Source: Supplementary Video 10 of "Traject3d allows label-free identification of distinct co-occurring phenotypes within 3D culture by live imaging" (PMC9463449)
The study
The authors film human prostate cancer cells (PC3 and derived lines) plated as single cells on a thin matrix layer in 96-well plates. Software segments and tracks each object, assigns it a state (letters A to P) at each time point from size, shape and movement, and groups objects with similar state sequences into numbered 'trajectories'.

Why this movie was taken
It is one of 23 animations, one per trajectory; this is trajectory 10. Panels, left to right: letter stacks giving the proportion of each state per 12 h interval across the group; a map of states (PCA of features, drawn as representative outlines) with grey lines for transitions, darker meaning a larger proportion; label-free phase contrast of the computer-chosen representative object, its outline coloured by current state (colours match the letters); a graph of area, displacement and distance travelled against frame number. Images are hourly, 10x objective; the printed clock runs from 1 to 96 h. No scale bar. The line or treatment of the object shown is not stated.

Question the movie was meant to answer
How do the state, size, shape and movement of objects in this trajectory change over four days?

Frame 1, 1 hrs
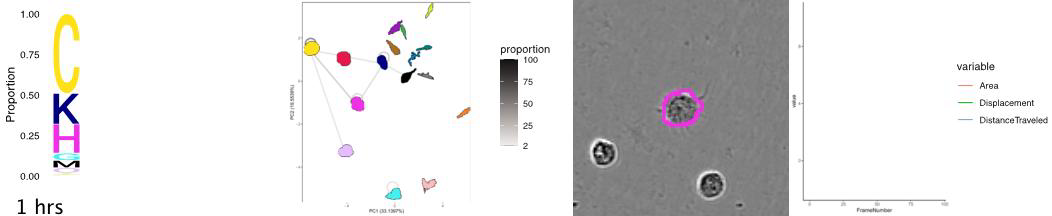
Single PC3-type prostate cancer cells have been seeded on a thin layer of matrix, and each must attach, spread, move and perhaps divide from there. In other work on such cells, integrins grip the matrix, actin polymerization pushes the edge outward, and actomyosin tension pulls the cell back toward a round shape. The balance between these, together with cell-cell adhesion once a cell has daughters or neighbours, decides whether an object stays compact, elongates and migrates, or grows into a multicellular cluster. The experiment asks which of these courses the objects in this trajectory follow over four days, and how state, size and movement change together.

At 1 h the representative cell, in state H, has probably begun to engage the matrix. It looks flatter and grainier than its two neighbours, and short, fine projections radiate from its rim, consistent with filopodia or retraction fibres. The neighbours remain rounded with bright phase halos, as expected of thick, poorly spread cells. None of the three is in contact or visibly polarized for migration. Across the group, compact state C makes up about half of the first 12 h, followed by K and H, so rounded forms dominate early. Size and movement have no plotted history yet.

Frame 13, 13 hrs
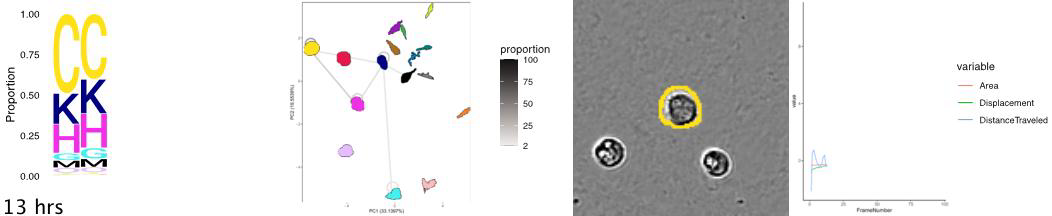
The representative cell pulls in its contacts and divides, and its daughters stay packed together as one compact body. Through 4 h it remains anchored by fine processes, while its label flickers between H and C. Between 4 and 5 h it withdraws from these, leaving faint fibres, and its body shrinks in profile by about a third to a smooth, phase-bright sphere at 6 to 7 h. A dark bar across its middle at 6 h looks like a metaphase plate, and at 8 h two rounded lobes lie side by side. Mitosis explains this order best: in cultured adherent cells, loss of focal adhesions at mitotic entry lets the margin retract, leaves retraction fibres and rounds the cell (PMC9106588).

By 9 h the two lobes merge into one outline, larger than the 6 to 7 h sphere. Daughters overlapping in a tight pair would fit; a regressed furrow leaving one binucleate cell cannot be excluded, as nuclei are unlabelled. State C persists from 4 h through all of this, so C does not report a single, inactive cell.

The object hardly leaves its place. Its neighbours stay rounded and separate, and both now carry phase-bright inclusions. Across the group, C falls slightly in the second 12 h while K and H rise, so some objects are probably leaving the most compact state.

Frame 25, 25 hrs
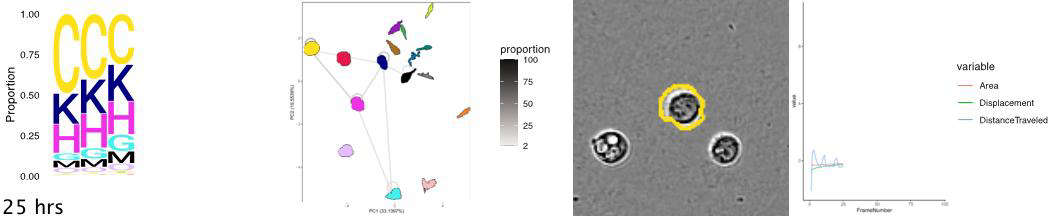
The compact object, now probably a pair of daughters rather than one cell, holds its shape without spreading. It is in state C at every hour from 14 to 25 h, keeps its phase-bright crescent, and neither divides again nor sends out a lasting protrusion. Cortical tension and adhesion between the daughters probably outweigh their grip on the matrix. A quiet stretch of this length would fit interphase after a division, but phase contrast cannot show whether the cells are cycling or arrested. With no fragmentation or collapse, there is no clear sign of death.

Measured against fixed debris, the object has moved by less than about a third of its own diameter since the start, so it is not migrating. The graph cannot be used to judge its steps, since the curve probably averages the group.

The neighbours also remain single and round. One gathers several large phase-bright inclusions, possibly vacuoles, while those in the other become less prominent.

The group is diversifying more than this object: C falls to roughly 30% in the third interval while G and M gain, and a new H–G link appears alongside K–G. Some objects are therefore leaving the compact state.

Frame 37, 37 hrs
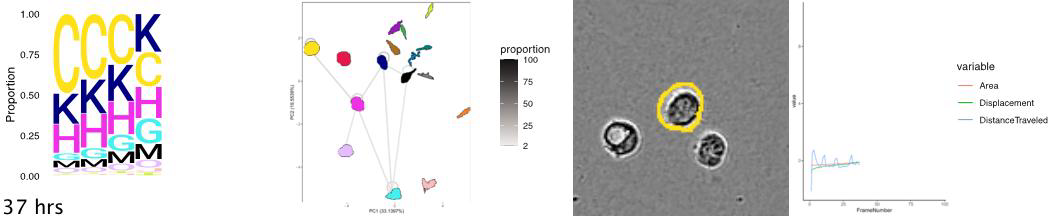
Both compact bodies remodel in a way that points to proliferation, with progeny held together instead of dispersing. The clearer case is the neighbour to the lower side. It is single at 31 h, a dark bar resembling a metaphase plate crosses it at 32 h, and two lobes sit side by side at 33 h. They overlap at 34 h, part at 35 h and look like one body at 36 h, so daughters probably roll over each other while staying attached.

The representative object lengthens by 31 h, shows two overlapping lobes at 33 h and three at 35 h, then rounds up again by 36 h. After the division seen at 8 h, three lobes suggest that at least one daughter has divided again, roughly a day later; transient blebbing remains possible, since no clear plate is resolved here. Cell-cell adhesion plus cortical tension probably draw the daughters back into a sphere.

Apart from a one-hour switch to H at 26 h, state C persists throughout, with little net movement and a modest enlargement of the outline, so this state can span such remodelling. In the other neighbour, several inclusions give way to one large one between 28 and 33 h, perhaps by vacuole fusion.

Across the group, K now exceeds C and G grows, with a new M–G link, so objects keep leaving the most compact state.

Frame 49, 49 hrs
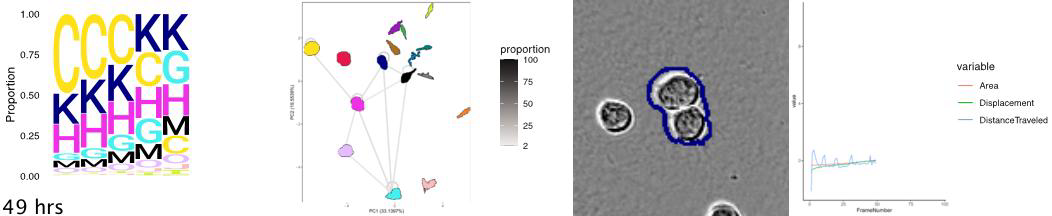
The compact object becomes multicellular on a larger scale by joining its lower neighbour. The two bodies are still separately outlined at 38 h; at 39 h one outline encloses both, and the state changes from C to K as the enclosed area nearly doubles. This jump reflects merging, not a burst of spreading. A pale gap still separates the bodies at first, so the shared outline at 39 h precedes firm contact; the gap closes over the next few hours to a broad, flattened interface by 47 h that persists at 49 h. Cadherin-type adhesion probably holds it: PC3 cells co-express E- and N-cadherin (PMC9997661), though neither is labelled here.

The lower body stays two-lobed from 38 to 44 h, as expected of two daughters from its apparent division near 33 h, and these compact into one mass by 47 h.

The separate neighbour's large inclusion shrinks at 42 h and is gone by 43 h, leaving the cell smaller and denser, perhaps by vacuole expulsion or collapse.

The plotted area has no step at the merger, so the curve probably summarizes the group rather than this object. Across the group, C shrinks to roughly a tenth while G rises to nearly match K and M grows, so most objects have left the most compact state. Whether others also do so by merging is not shown.

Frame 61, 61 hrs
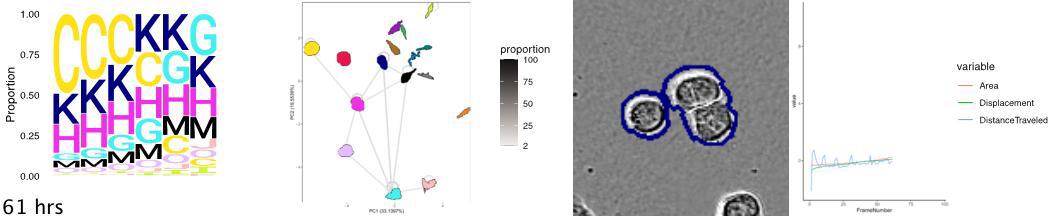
The cluster stays one cohesive body and begins to take in the remaining neighbour, rather than releasing migrating cells. The two original bodies stay pressed together along a flattened interface. A bright internal boundary divides the upper body from about 55 h, and the lower body briefly splits into two clear lobes at 57 to 58 h before rounding up again by 60 h. Each original body therefore probably holds several tightly packed cells. The lower body's split may be another division, about a day after the one near 33 h, or may simply expose existing daughters. Cell-cell adhesion and cortical tension probably keep the progeny compact. The object's switches between K and H accompany modest changes of outline, so they probably reflect a boundary between similar states.

Between 60 and 61 h the neighbour comes close enough to share the outline, joined only by a narrow neck, and the state returns to K. This is first contact at most; a firm junction is not yet shown. The neighbour looks intact and slightly larger than at 51 h, which weakens my earlier suggestion of collapse.

Across the group, G now leads, C is nearly gone, and J becomes noticeable with a new G–J link, so larger, more irregular forms are replacing compact ones.

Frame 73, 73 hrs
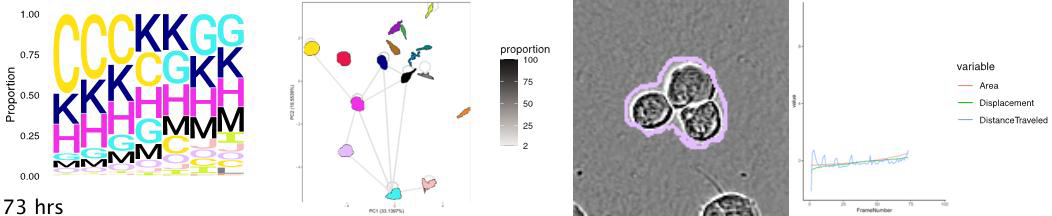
The cluster now secures its third member. The neighbour's narrow neck at 61 to 63 h shortens and broadens into direct contact by 65 to 69 h, and it stays attached at 73 h. This firms up the tentative contact noted earlier. Cell-cell adhesion probably holds the contact while cortical tension draws the bodies together. The object is K at 62 h, M for one hour at 63 h, K again, then G from 65 h and O from 72 h as the elongated outline becomes a rounded trefoil, so these switches follow cluster geometry more than migration.

A bright boundary separates a smaller and a larger lobe of the upper body from 66 to 70 h, then is lost at 71 h, leaving one large rounded body at 73 h. The lower body shows an internal boundary of its own at 70 h. Such boundaries have come and gone before in both bodies, so daughters sliding over one another in a thick mass explain this better than repeated failure of cytokinesis, although fusion or binucleate cells cannot be excluded without a nuclear label.

At the cluster's lower side, a separate, thick rounded colony at the edge of the field extends a thin process at 72 to 73 h. It does not reach the cluster, but it shows that cells on this matrix can begin to protrude after days of staying compact.

Across the group, G still leads K, H and M, and rarer states gain a little.

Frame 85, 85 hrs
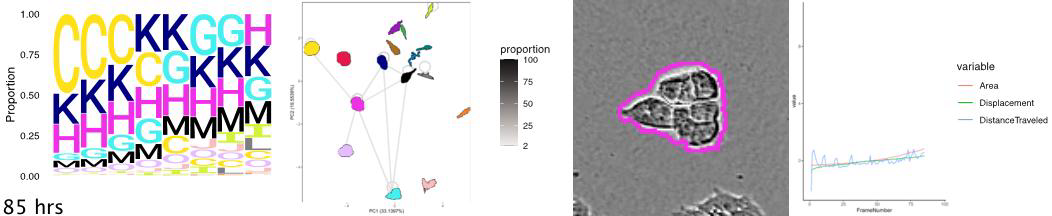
The cluster compacts into one tightly joined group, then its third member pushes outward while staying attached. The gaps between bodies narrow until contacts are broad by 79 h, and the outline is smooth by 81 h. The third member then tapers into a point at 83 h that persists at 85 h. Its free side faces away from its partners, so cell contacts probably suppress protrusion at the junctions and favour actin-driven extension or matrix grip at the open edge. No cell detaches, so this is polarization rather than escape.

The upper body shows separate lobes again at 75 and 77 h, and internal boundaries cross both original bodies at 85 h. This supports several packed daughters that had overlapped, though nuclei remain unseen.

The neighbouring colony changes more. Its thin process shortens after 75 h, and the visible part of the colony goes from thick and halo-edged to flat, with a ruffled, spiky margin by 81 to 85 h. Stronger matrix adhesion and actin-driven spreading probably overcome its tension, while the cluster stays mostly compact beside it.

The object's label flickers among O, G and H from 78 to 84 h with little change of form, so its H at 85 h is weak evidence for joining the group trend, in which H leads K while G falls. H also held the isolated cell at 1 h, so state does not report cell number.

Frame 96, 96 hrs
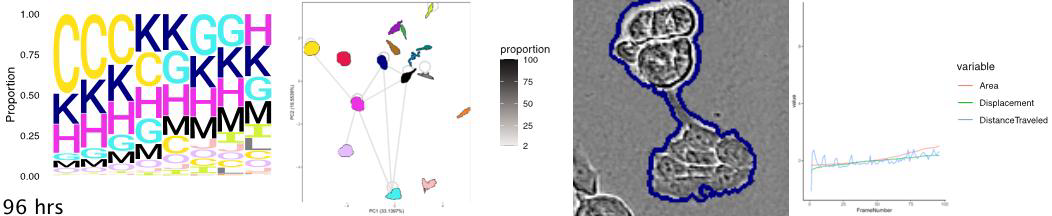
The cluster's edge cell cannot sustain its protrusion, and the cluster's last big change comes from a neighbouring colony that reaches out to it. The third member stays tapered to 88 h, is largely hidden or drawn in at 89 to 90 h, extends a narrower spike at 91 to 92 h, and is short and blunt by 94 h. This suggests cycles of actin-driven extension and actomyosin retraction, so the polarization I described was transient. State flips among H, C and O follow that shape change; C at 89, 90 and 94 h clearly labels a multicellular object.

The flattened colony projects a thin process toward the cluster by 92 h, and it lengthens to reach the cluster's rim at about 94 h. At 95 h a bridge links them within one outline, now K, and it is thicker at 96 h. Stable adhesion is unproven. The colony, thick and rounded two days earlier, is now a flat sheet with several internal cell boundaries, so this matrix permits a switch to spreading; the cluster's continued compactness probably reflects its own balance of tension and adhesion. The sudden gain in enclosed area is again aggregation, not growth, and the plotted area shows no matching step.

Each letter stack covers a whole 12 h interval and is fixed once drawn, so it cannot show whether the group changed within these last hours; H leads that interval.

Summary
Cells on thin matrix balance adhesion and actin-driven protrusion, which spread them, against cortical tension and cell-cell adhesion, which probably keep them compact. The representative cell is anchored by fine processes until 4 h, then retracts, rounds up, shows a plate-like dark bar at 6 h and two lobes at 8 h, and is one compact body again at 9 h. This is best read as a division whose daughters stay packed together. The body then stays round and nearly stationary until about 31 h and is three-lobed at 35 h, while its lower neighbour shows a similar bar at 32 h and two lobes at 33 h. One outline encloses both from 39 h, and the gap closes to a flattened interface by 47 h. The remaining neighbour joins between 61 and 69 h, forming the trefoil seen at 73 h. Internal boundaries repeatedly appear and vanish, as expected if several cells overlap in each original body. The cluster compacts by 81 h, and its third member extends and shortens at its free edge from 83 to 94 h without detaching. Meanwhile a neighbouring colony, thick and rounded until about 71 h, flattens; it sends a process toward the cluster by 92 h and is bridged to it at 95 h. Growth here therefore combines probable proliferation with aggregation, without dispersal.

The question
The movie answers partly. Across the group, C leads for the first 36 h, K from 36 to 60 h, G from 60 to 84 h and H in the last interval. The representative object flickers between H and C, holds C almost throughout to 38 h (H at 26 h), becomes K at the first merger, then passes through H, K, a brief M, G and O as it becomes three-lobed, flickers among G, O, H and C while compacting and protruding, and ends as K. Its shape changes from round to two-lobed to trefoil to bridged. Its outline nearly doubles at 39 h and grows by about 45% at 61 h, yet the plotted area rises smoothly, and the peaks in distance travelled fall at the same hours in other trajectories' graphs. The curves therefore probably summarize each group, with the shared peaks having a common, perhaps technical, cause. They show a gentle rise in area and displacement for the group and cannot be read as this object's history. The object itself moved less than about a third of its own diameter in the first 38 h, so sustained migration is unsupported. One object cannot show whether others also merge.

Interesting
First, the cluster arises both by apparent division within bodies (8 h, about 33 h) and by joining of separate bodies (39 h, 61 to 69 h), so it is probably not clonal. I am confident of the merging and of the two-lobed stages, less so of completed cytokinesis and stable junctions. A nuclear reporter, two mixed fluorescent lines, and blocking E- and N-cadherin, both expressed by PC3 cells (PMC9997661), would test division, clonality and adhesion.

Second, a neighbouring colony turns from thick and rounded to flat between about 72 and 85 h while the cluster beside it stays compact. A timed change in contractility, adhesion or local matrix could explain it. In PC3 cells embedded in matrix, other work describes spherical aggregates that later protrude and elongate into invasive chains (PMC7955138), so the colony may be further along a similar course. Confidence is high for the change, low for its cause. Myosin light-chain imaging, mild ROCK inhibition and labelled matrix would separate these.

Third, a rounded neighbour carries phase-bright inclusions that give way to one large one, lost by 43 h, yet the cell later joins the cluster intact. Vacuole fusion and expulsion, perhaps after macropinocytosis, is possible; confidence is low. Fluorescent dextran, a lysosomal dye and a viability reporter, followed at minute intervals, would test it.

